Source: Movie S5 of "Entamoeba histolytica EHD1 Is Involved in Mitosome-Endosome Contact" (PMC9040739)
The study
The authors work on Entamoeba histolytica, the parasite that causes amoebiasis. They study EHD1, a member of the EH domain protein family, whose members take part in endocytosis in other organisms. They express tagged EHD1 in trophozoites and image fixed and living cells.

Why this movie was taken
It belongs to the endocytosis assays, with fluorescent transferrin as the substrate for receptor-mediated endocytosis. Living trophozoites express GFP-EHD1 (green). Alexa Fluor 568-transferrin (red) was added to the medium at 100 µg/mL, and imaging began immediately afterwards. Cells were attached to a collagen-coated glass-bottom dish, kept at 35°C and filmed on a confocal microscope. Single merged two-colour panel, 300 frames. The frame interval is not given; the methods say live imaging lasted up to 30 min. No clock is printed. Scale bar 5 µm.

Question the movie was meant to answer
Where are GFP-EHD1 and transferrin in living trophozoites after transferrin is added, how do the two signals relate to each other, and does this change over time?

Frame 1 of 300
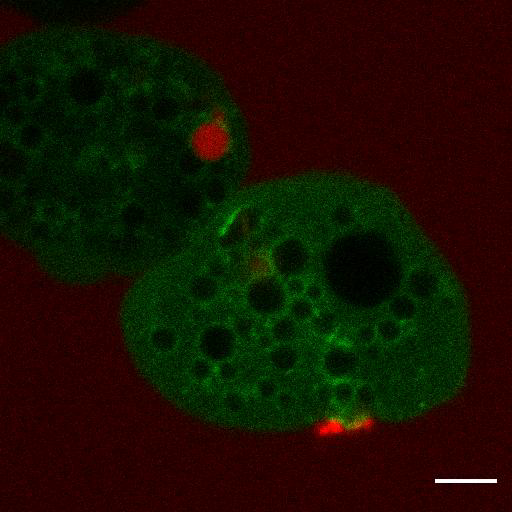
These are *Entamoeba histolytica* trophozoites, amoebae that feed by continually engulfing fluid and particles into a large, changing population of vacuoles. EHD proteins are ATPases that, in other organisms, assemble on membranes, bend or tubulate them, and help move cargo such as transferrin through endosomes and back to the surface. Here GFP-EHD1 reports where the protein gathers, and fluorescent transferrin reports where cargo binds and enters. The test is whether EHD1 joins transferrin at the surface, on the new vacuole, or later.

Uptake has already begun. The upper cell holds a vacuole about 3 µm wide, whose transferrin is much brighter than in the medium, so cargo has probably been concentrated by binding or by fluid removal. A smaller transferrin-containing compartment adjoins it. The lower cell carries transferrin clumped at an indentation of its surface, partly overlapping GFP-EHD1; this could be an endocytic site or merely adherent aggregate. Most of its vacuoles lack transferrin, so they probably predate the label or have not received it.

Much GFP-EHD1 is diffuse in the cytoplasm, but it also marks some small vacuole rims and forms a bright arc beside a weakly labelled compartment near the neighbouring cell. EHD1 therefore appears to be recruited to selected membranes, and the strongly loaded vacuole has little visible coat.

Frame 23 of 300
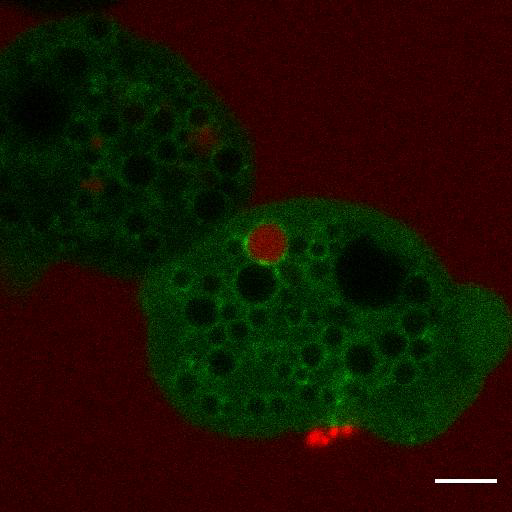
The lower trophozoite now shows EHD1 on the membrane of a transferrin-filled vacuole. This is not the compartment beside the bright arc but a second, initially blurred one a few micrometres deeper: it becomes a sharp, roughly 3 µm vacuole by frame 16, and by frame 23 it holds transferrin at just over twice the medium's level and has a GFP-EHD1 rim, brightest in patches and nearly twice the cytoplasmic signal. The blurred start suggests that it partly rose into the optical section, though filling or fusion could contribute. The upper cell's loaded vacuole fades with softening edges while other vacuoles appear, so it more likely left focus than emptied.

EHD1 does not need visible cargo to bind, since several transferrin-free vacuoles also have rims. The arc near the neighbouring cell softens into a haze by about frame 6 and is gone within about ten frames, together with its compartment, so movement out of plane is likely, though transient membrane association remains possible.

The surface transferrin stays outside as beads, and its overlap with EHD1 disappears. A trail of EHD1 patches leads inward without detectable transferrin, so internalisation there is not shown. Meanwhile, the cell pushes out vacuole-free, bleb-like pseudopods whose diffuse GFP-EHD1 shows no obvious edge enrichment.

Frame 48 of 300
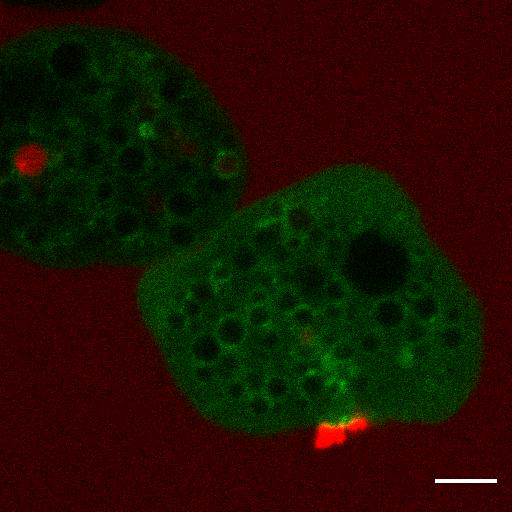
The lower trophozoite now concentrates more EHD1 beneath the attached transferrin. The beads thicken into a compact mass, overlap with EHD1 returns as a thin strip where it meets the cell, and the inward trail broadens into a cluster of patches and small vacuole rims. This persistence weakens the idea of chance contact and fits local endocytic membrane traffic, although the mass stays outside. One faint transferrin spot beyond the trail by frame 48 could be cargo from here, but no transfer was seen.

The EHD1-rimmed vacuole blurs and fades, probably leaving focus; a dim, sharp-edged vacuole then occupies its place, so cargo loss cannot be inferred. In the upper cell, EHD1 rings a small, weakly loaded vacuole near the edge but not a brighter one deeper inside. Cargo load alone evidently does not set recruitment; membrane identity or age may.

The lower cell rounds off its old pseudopod and extends another beside its neighbour, away from the transferrin. Rearward capping might be gathering the mass.

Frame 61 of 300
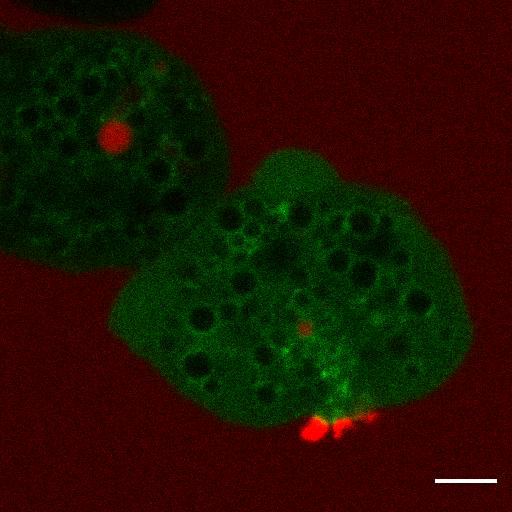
The lower trophozoite keeps its EHD1-rich membranes focused on the attached transferrin: patches and small rims form a persistent fan from the contact site toward the faint internal spot. That spot becomes a clearer compartment about 1 µm wide and stays nearly in place while neighbouring vacuoles shuffle. It has no distinct EHD1 rim. Fusion or concentration could brighten it, as could better focus, and no carrier is seen linking it to the surface. Outside, the mass loosens into separate clumps along the membrane, and the strip of overlap with EHD1 thins.

In the upper cell, the bright vacuole drifts out of view at the field edge while a second one appears deeper inside, initially dim, probably rising into focus. A compact EHD1 ring lies beside it at first, then disappears, leaving no obvious coat.

The lower cell's side pseudopod broadens into the body, and a vacuole-free bleb suddenly bulges opposite the transferrin. This polarity fits rearward capping, though the clumps' spreading does not.

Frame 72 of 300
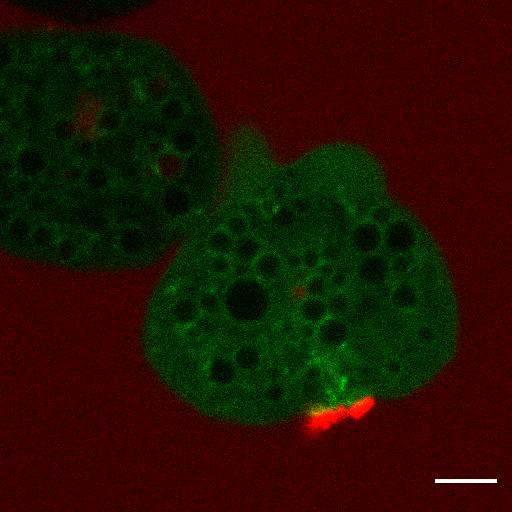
The lower trophozoite gathers its attached transferrin again: the separate clumps close into a nearly continuous band along the membrane, reversing the earlier spread. EHD1 stays beneath it, and its overlap with the band's inner face roughly doubles, while the fan narrows to a short column as its inner patches fade. Membrane traffic or remodelling therefore seems to tighten around this contact when the cargo is gathered, although the cargo still remains outside.

The internal transferrin spot moves about 2 µm further from the contact and dims. This could be inward transport plus defocus, dilution or cargo loss, but no carrier feeds it and no EHD1 ring forms. A large transferrin-free vacuole sharpens nearby, probably by rising into focus.

In the upper cell, the bright vacuole blurs and fades, most likely leaving focus. A weakly loaded one near the edge sharpens with an EHD1 patch on one side, again showing selective recruitment.

The lower cell's bleb subsides by frame 68; new vacuole-free bulges then form on that side, still opposite the transferrin. With the regathering, this modestly favours rearward capping.

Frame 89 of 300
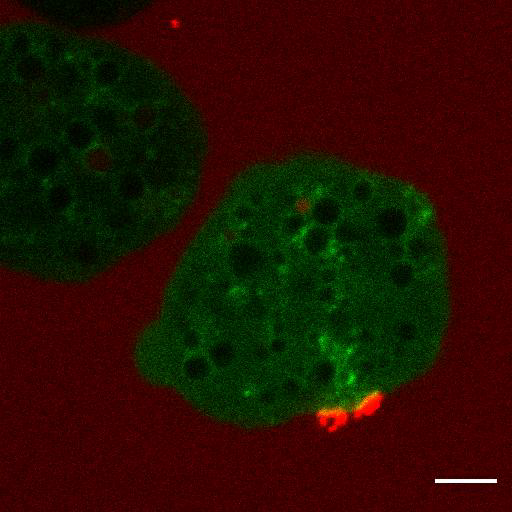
The lower trophozoite now assembles EHD1 at several internal sites as well as beneath the attached transferrin. From about frame 81, patches brighten around transferrin-free vacuoles near the internal cargo spot, then along the far cell edge. Recruitment is therefore not confined to the contact, although the column there persists and its patches become more distinct.

A thin EHD1–transferrin overlap lines the inner face of the mass and survives as the mass parts into two clumps. Stable membrane apposition or slow local uptake would fit; the mass remains outside. A free transferrin particle in the medium by frame 89 makes adherent aggregate more plausible.

The internal spot travels roughly 7 µm away from the contact, outpacing the large vacuole drifting the same way. It fades around frame 75 and recovers by frame 81, so its earlier dimming was probably defocus. Vacuoles enter the opposing lobe, suggesting cytoplasmic flow carries them. As that lobe flattens, a new bleb emerges on the flank, weakening the simple rearward-capping picture.

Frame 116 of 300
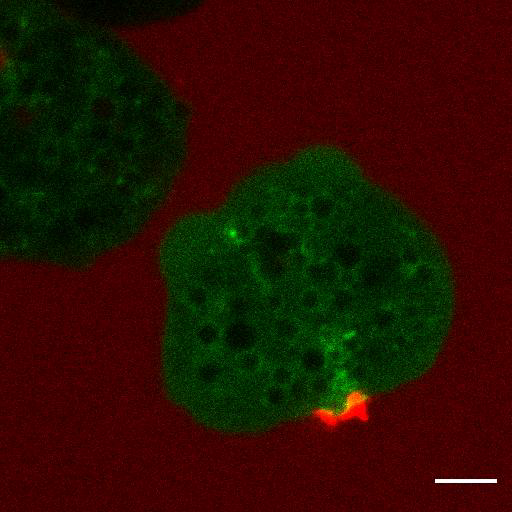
The lower trophozoite now draws part of the attached transferrin into a recess of its surface. The two clumps rejoin by about frame 103; one then pushes inward, and its inner side overlaps EHD1 more strongly through frame 116, with dense EHD1 patches filling the cytoplasm behind it. This strengthens the case for an endocytic cup, but the mass remains continuous with the outside and no cargo-filled vesicle separates.

Around frame 103, the EHD1 column briefly reaches a large, irregular vacuole. This vacuole, about 4 µm wide by frame 111, contains transferrin at only a fraction of the medium's level, so it is unlikely to be a fresh gulp of medium, and it carries a one-sided EHD1 arc that fades by frame 116. Its lobed outline suggests fusion, with EHD1 perhaps on a remodelling membrane domain, though focus could contribute. The small internal cargo spot is lost by frame 98, so its fate is unknown.

At the far edge, EHD1 patches line a slightly scalloped stretch of the surface until about frame 103. Transferrin there never exceeds the level in the medium, so EHD1 can gather at the surface without attached cargo. The flank bleb subsides and new vacuole-free lobes emerge opposite the main mass, restoring the earlier polarity.

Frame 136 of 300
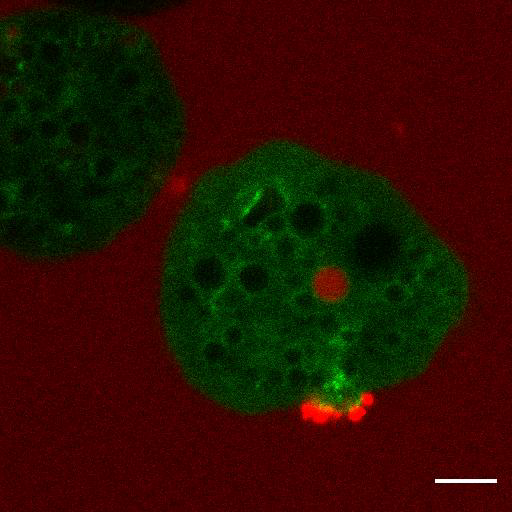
The lower trophozoite fails to complete the apparent endocytic cup in this plane: the recess opens out by about frame 126, its transferrin spreads into a band along the membrane, and the mass then breaks into beads. No vesicle separates, so frame 116 is better read as reversible membrane folding or an aborted cup. EHD1 persists beneath it, with thinner overlap.

A transferrin-filled vacuole appears about 10 µm inside, beyond the EHD1 column. It starts at about frame 131 as a blur overlapping a small, sharp, weakly loaded vacuole already there, then is nearly 3 µm wide and sharp by frame 136, with transferrin at about twice the medium's level. That progression fits a loaded sphere rising into focus past the smaller one; fusion or filling is less likely, and its origin is unknown. It has no distinct EHD1 rim, unlike the loaded vacuole at frame 23.

EHD1 instead lines one side of the irregular, nearly transferrin-free vacuole, where it lengthens into a straight strip as the vacuole elongates. This supports a remodelling membrane domain, perhaps flattening or tubulating. Opposite the mass, the lobes merge and vacuoles move in. From about frame 128 a second transferrin aggregate comes into view, blurred, between the cells and against the upper trophozoite's edge.

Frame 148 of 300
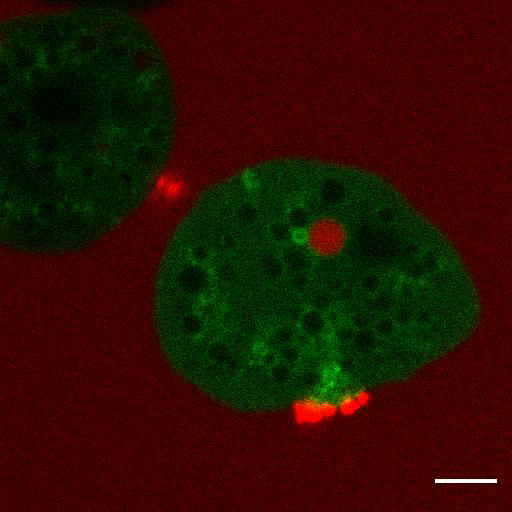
The lower trophozoite now places EHD1 directly beside its transferrin-loaded vacuole. The vacuole moves about 4 µm further from the surface contact, keeping nearly the same size and brightness and no continuous EHD1 rim. Around frame 144 an EHD1 patch gathers against it, and by frame 148 this resolves into a ring about 1 µm wide with no detectable transferrin inside. The ring could be a small vacuole docking to fuse, or membrane leaving by budding or tubulation; chance contact is also possible, and no transfer is seen.

The irregular vacuole narrows to a slit alongside its EHD1 strip by frame 138, then both disappear. This supports flattening, though loss of focus may explain the final disappearance.

At the surface, EHD1 still underlies the transferrin, whose beads draw closer without entering. Passing transferrin particles in the medium further favour adherent aggregate. In the upper cell, a loaded vacuole appears briefly with an unevenly bright interior, then leaves the field.

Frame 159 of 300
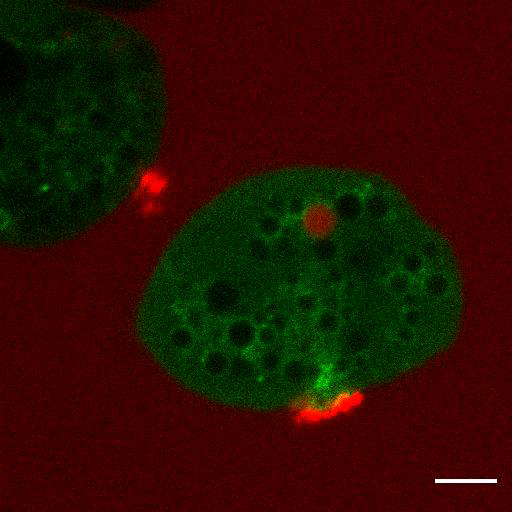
The lower trophozoite keeps its small EHD1-ringed vacuole beside the transferrin-loaded vacuole as both move toward the far edge, from frame 148 through 155. This shared movement makes chance contact less likely and favours tethering, although crowding or shared flow could also keep them together. The ring never gains detectable transferrin, and by frame 159 it has lost its outline and become a diffuse patch. It may have fused, collapsed or left focus. The loaded vacuole also dims and softens by then, so neither fusion nor cargo exit can be inferred.

At the surface, the transferrin beads close into a continuous curved band, with EHD1 overlap along its inner face essentially unchanged, and no vesicle separates. The cell body spreads sideways while the EHD1 column stays with the transferrin, supporting recruitment anchored at this contact. The second aggregate sharpens against the upper trophozoite's edge without comparable EHD1. Proximity to aggregate alone may therefore be insufficient, but the aggregate is still coming into focus and its attachment may lie outside this plane.

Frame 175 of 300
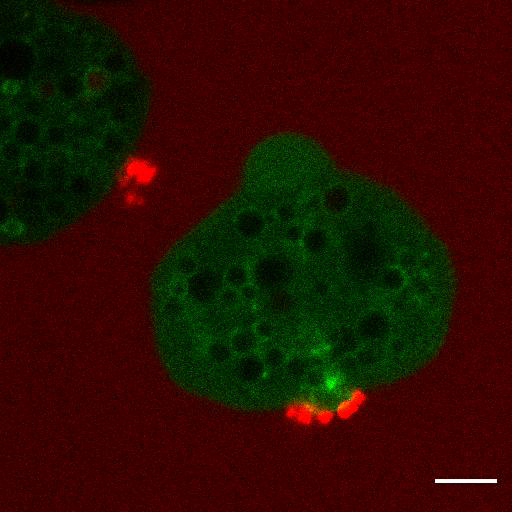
The lower trophozoite tightens its EHD1 at the transferrin contact: the column contracts into a compact, bright focus just inside the membrane by frame 175, with weaker patches behind it. Outside, the transferrin band splits into three clumps, still with thin inner overlap but no separating vesicle. This fits membrane remodelling anchored at the contact, not demonstrated uptake.

The brightly loaded vacuole blurs and fades by about frame 170, so it most likely left focus. A different, weakly loaded vacuole, about 2 µm wide, sharpens near the EHD1 column by frames 170–172, then fades. It has no distinct EHD1 coat, and its source is unseen.

In the upper trophozoite, a weakly loaded vacuole near the edge comes into view with a patchy EHD1 rim, again placing EHD1 on some cargo-containing membranes. The aggregate outside still has no matching EHD1.

Between frames 172 and 175 the lower cell throws out a vacuole-free bleb, probably pressure-driven, roughly opposite the transferrin, while the contact stays put.

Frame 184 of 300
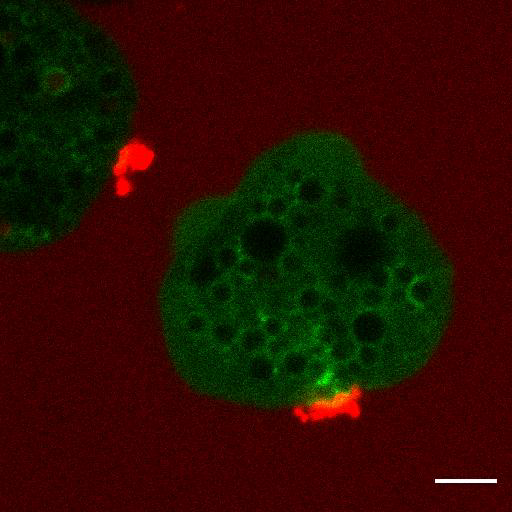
The upper trophozoite now gives the clearest case so far of EHD1 on a cargo-containing membrane: its weakly loaded vacuole, about 2 µm wide with the coat, changes from a patchy to a nearly continuous EHD1 rim, more than twice as bright as the cytoplasm. Its transferrin is only about half the medium's level, so a strong coat here goes with a light load. A smaller EHD1-positive compartment protrudes from it at frame 178, shrinks to a stub by frame 181 and is gone by about frame 183. Fusion into the larger vacuole could explain this, but so could budding or a shift in focus, and the rim itself begins to blur by frame 184.

The aggregate outside this cell becomes sharper and larger in the plane, and by frames 183–184 a first faint EHD1 overlap appears along its inner face.

In the lower cell, a transferrin-free vacuole near the far edge gains a thick EHD1 arc, again showing that recruitment does not require visible cargo. At the surface, the three transferrin clumps merge into one mass by about frame 183, and the overlap along its inner face thickens. The compact EHD1 focus stretches into a short streak with patches behind it, but no cargo vesicle separates.

The bleb broadens into a lobe that vacuoles enter, so cytoplasm is flowing in; another vacuole-free bleb appears abruptly between frames 183 and 184 on the flank facing the neighbour.

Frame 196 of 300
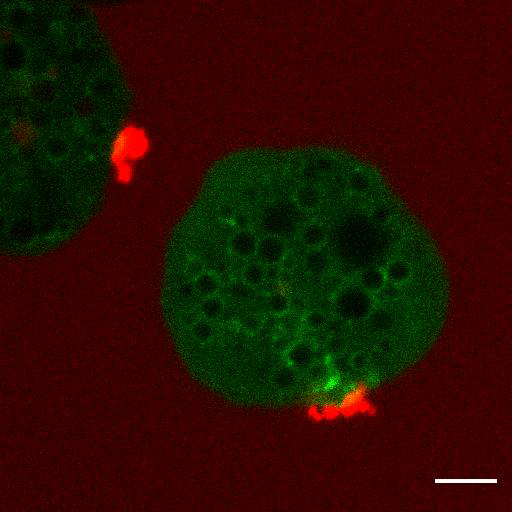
The lower trophozoite turns its flank bleb into working cell body: the vacuole-free bulge swells by frame 186, then merges with the neighbouring lobe by about frame 190 as the cleft between them fills. Vacuoles later approach its base as the cell rounds up, consistent with pressure-driven expansion followed by cytoplasmic inflow.

EHD1 stays anchored at the transferrin contact throughout. Its bright focus sends a short arm inward, close to a transferrin-free vacuole with a patchy EHD1 rim. Outside, the mass partly resolves into beads while one clump presses against the membrane with strong overlap; still no vesicle separates. Deeper inside, a small transferrin spot overlapping weak EHD1 is visible at frame 196, too briefly to trace its origin. The thick EHD1 arc at the far edge thins by about frame 190, so that recruitment was transient or left focus.

The upper trophozoite now gathers EHD1 at its own transferrin contact: a strip along the aggregate's inner face grows from about frame 186 and by frame 195 is clearly brighter than the cytoplasm. Recruitment beneath attached transferrin thus appears in both cells, though sharper focus may have helped reveal its start. The EHD1-ringed vacuole there blurs away by about frame 192, probably leaving the plane; other weakly loaded compartments appear without distinct coats.

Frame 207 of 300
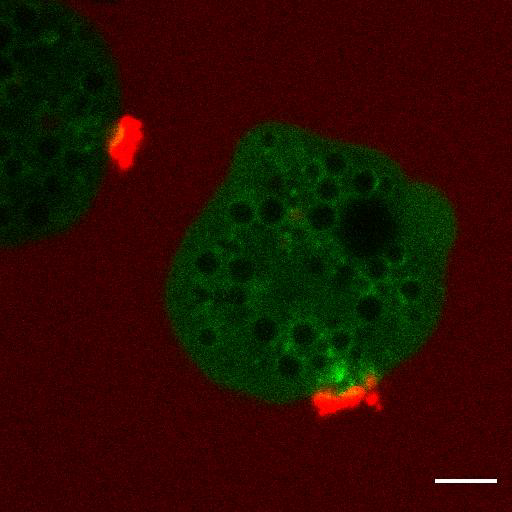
The upper trophozoite strengthens EHD1 at its own transferrin contact. By frames 203–207 the aggregate is compact, the strip along its inner face is about twice as bright as the cytoplasm, and patchy EHD1-positive membranes lie in the cytoplasm behind it. The aggregate occupies nearly the same area in the plane as ten frames earlier, so a focal shift alone explains the gain poorly; continued recruitment as contact tightens fits better.

In the lower cell the EHD1 focus persists, with its inner arm shorter. The transferrin clumps partly close into a band with overlap along its inner face, but none separates inward.

The weak internal transferrin spot can now be followed. It moves about 6 µm away from the contact, as a fainter second spot trails it. Neither has a distinct EHD1 rim. Nearby vacuoles shift the same way as a bleb erupts opposite the contact by frame 200 and later admits vacuoles, so cytoplasmic flow probably carries them. Another vacuole-free bleb appears on the flank by frame 207.

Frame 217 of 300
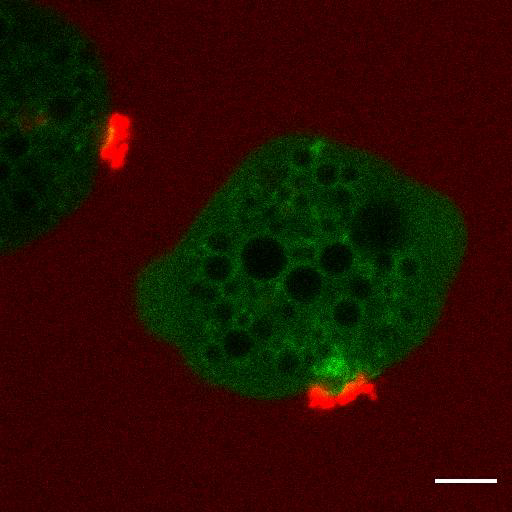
The lower trophozoite reorganises its EHD1 at the transferrin contact: the compact focus spreads into a broader, patchier zone by frame 217, while the outside clumps close into an arched band with only thin overlap. Part of the band bows into the cell, but none separates, so this is still membrane shaping without demonstrated uptake.

EHD1 also gathers at the opposite edge, where a patch about 1 µm wide persists from frame 209 onward as the margin draws down to it. No transferrin is detectable there, so attached cargo is not needed for recruitment near the surface. A weakly loaded vacuole nearby comes and goes without a distinct EHD1 rim, probably crossing the focal plane, as do the large transferrin-free vacuoles that sharpen mid-cell.

The upper trophozoite carries its aggregate along as it shifts away, supporting firm attachment; a thin EHD1 overlap survives but the patches behind it weaken. On the lower cell's flank, a vacuole-free bleb extends about 3 µm from frame 214, probably pressure-driven.

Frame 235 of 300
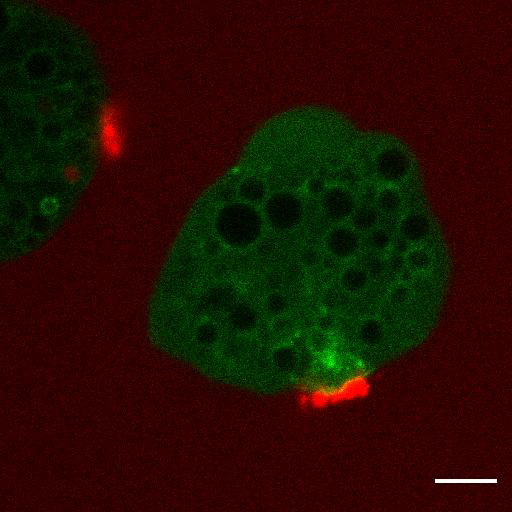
The upper trophozoite now shows strong EHD1 recruitment to a cargo-containing vacuole. A weak, irregular transferrin compartment with patchy EHD1 at frame 220 becomes a round vacuole nearly 3 µm wide by frame 223, and its rim is thicker and brighter at frame 226 before it leaves the field. Coat assembly during vacuole rounding or fusion would fit, though rising into focus could sharpen both signals. By frame 235 a small transferrin spot without a distinct coat lies near an EHD1 ring without visible cargo, so association remains selective.

In the lower cell, EHD1 at the contact spreads inward as patches and small rims while the transferrin band flattens; inner-face overlap persists, but nothing separates. The opposite-edge EHD1 patch disperses by about frame 223, so it was transient there or left focus.

A vacuole-free bleb erupts at that margin by frame 229 and holds a large vacuole by frame 235, as another lobe swells beside it, while the old flank bleb is absorbed. The upper aggregate's weaker overlap coincides with blurring, so EHD1 loss cannot be inferred.

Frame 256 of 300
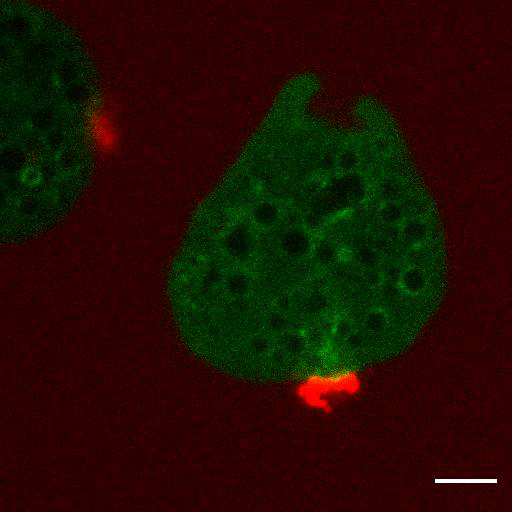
The lower trophozoite opens a cup at the pole opposite the transferrin contact: between frames 249 and 253 its broad, vacuole-free lobe gives way to two arms, which by frame 256 flank a gap about 4 µm wide. This resembles a macropinocytic cup in cross-section, though two separate pseudopods are possible. It has not closed, and neither EHD1 nor transferrin is enriched along it, so EHD1 is not needed in visible amounts at this stage.

EHD1 instead lines one side of another irregular vacuole whose transferrin is far below the medium's level. From frame 242 this vacuole elongates and moves toward the cup, while its EHD1 strip lengthens and at frames 243–246 runs beyond the lumen toward the contact. This recurrence of the earlier strip supports a remodelling domain, perhaps tubulating. The lumen's outline softens by frame 256, but the strip is still distinct.

At the contact, the EHD1 focus weakens but inner-face overlap persists; the transferrin mass grows an outward tail, with no internalisation seen. In the upper cell, the EHD1 ring remains without visible cargo while the nearby transferrin spot fades, showing no transfer.

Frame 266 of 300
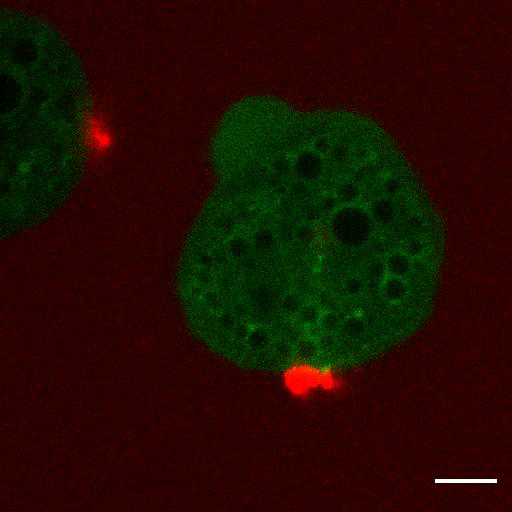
The lower trophozoite closes the cup opposite its transferrin contact. Its arms converge by frame 258, enclose a small pocket of medium at frame 259, and form one smooth, vacuole-free lobe by frame 261. Neither EHD1 nor concentrated transferrin marks the closing membrane. This fits macropinocytic sealing, and in the study's companion transferrin movie a cup also seals without EHD1, which coats the enclosed endosome only several frames later. Here, no medium-filled vacuole can be followed inward, so two pseudopods simply merging and squeezing fluid out remains possible. Between frames 264 and 266 a bleb about 6 µm wide erupts on the flank.

The EHD1 strip beside the irregular vacuole diffuses and is lost by about frame 261. EHD1 also brightens where two transferrin-free vacuoles touch, yet they stay separate, so this may be tethering rather than fusion.

At the contact, transferrin compacts as its tail retracts, while the EHD1 column disperses into patches and overlap shrinks by about half. A faint transferrin compartment emerges about 11 µm inside by frames 264–266, with EHD1 patches between it and the contact but no visible carrier.

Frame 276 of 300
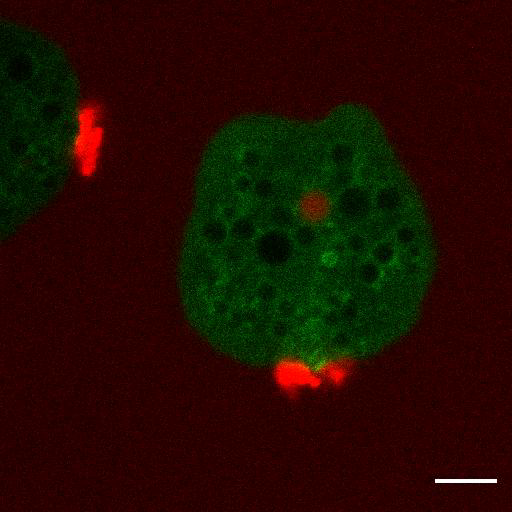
The lower trophozoite's faint internal transferrin compartment resolves into a round vacuole about 2.4 µm wide, sharpening steadily to more than twice the medium's transferrin level as it moves roughly 2.5 µm further from the surface contact. Rising into focus explains this best, though filling or fusion could contribute. It has no distinct EHD1 rim. An EHD1 ring about 1 µm wide appears instead between it and the contact by frame 276, without visible transferrin, so the protein again favours a neighbouring compartment over the loaded one.

At the contact, a wedge of EHD1-rich cytoplasm and membrane protrudes between two separating transferrin clumps, backed by a broader, hazier EHD1 zone. Overlap with the transferrin itself does not recover and even declines slightly, so the cell surface seems to push into the gap between the clumps rather than tighten around them, and no cargo is seen entering.

The flank bleb becomes cell body as its neck fills and vacuoles, some with EHD1 patches, move in; a second vacuole-free lobe grows beside it from frame 269. The upper cell's aggregate extends into a sharp band about 6 µm long, probably partly through focus, with only slight EHD1 overlap.

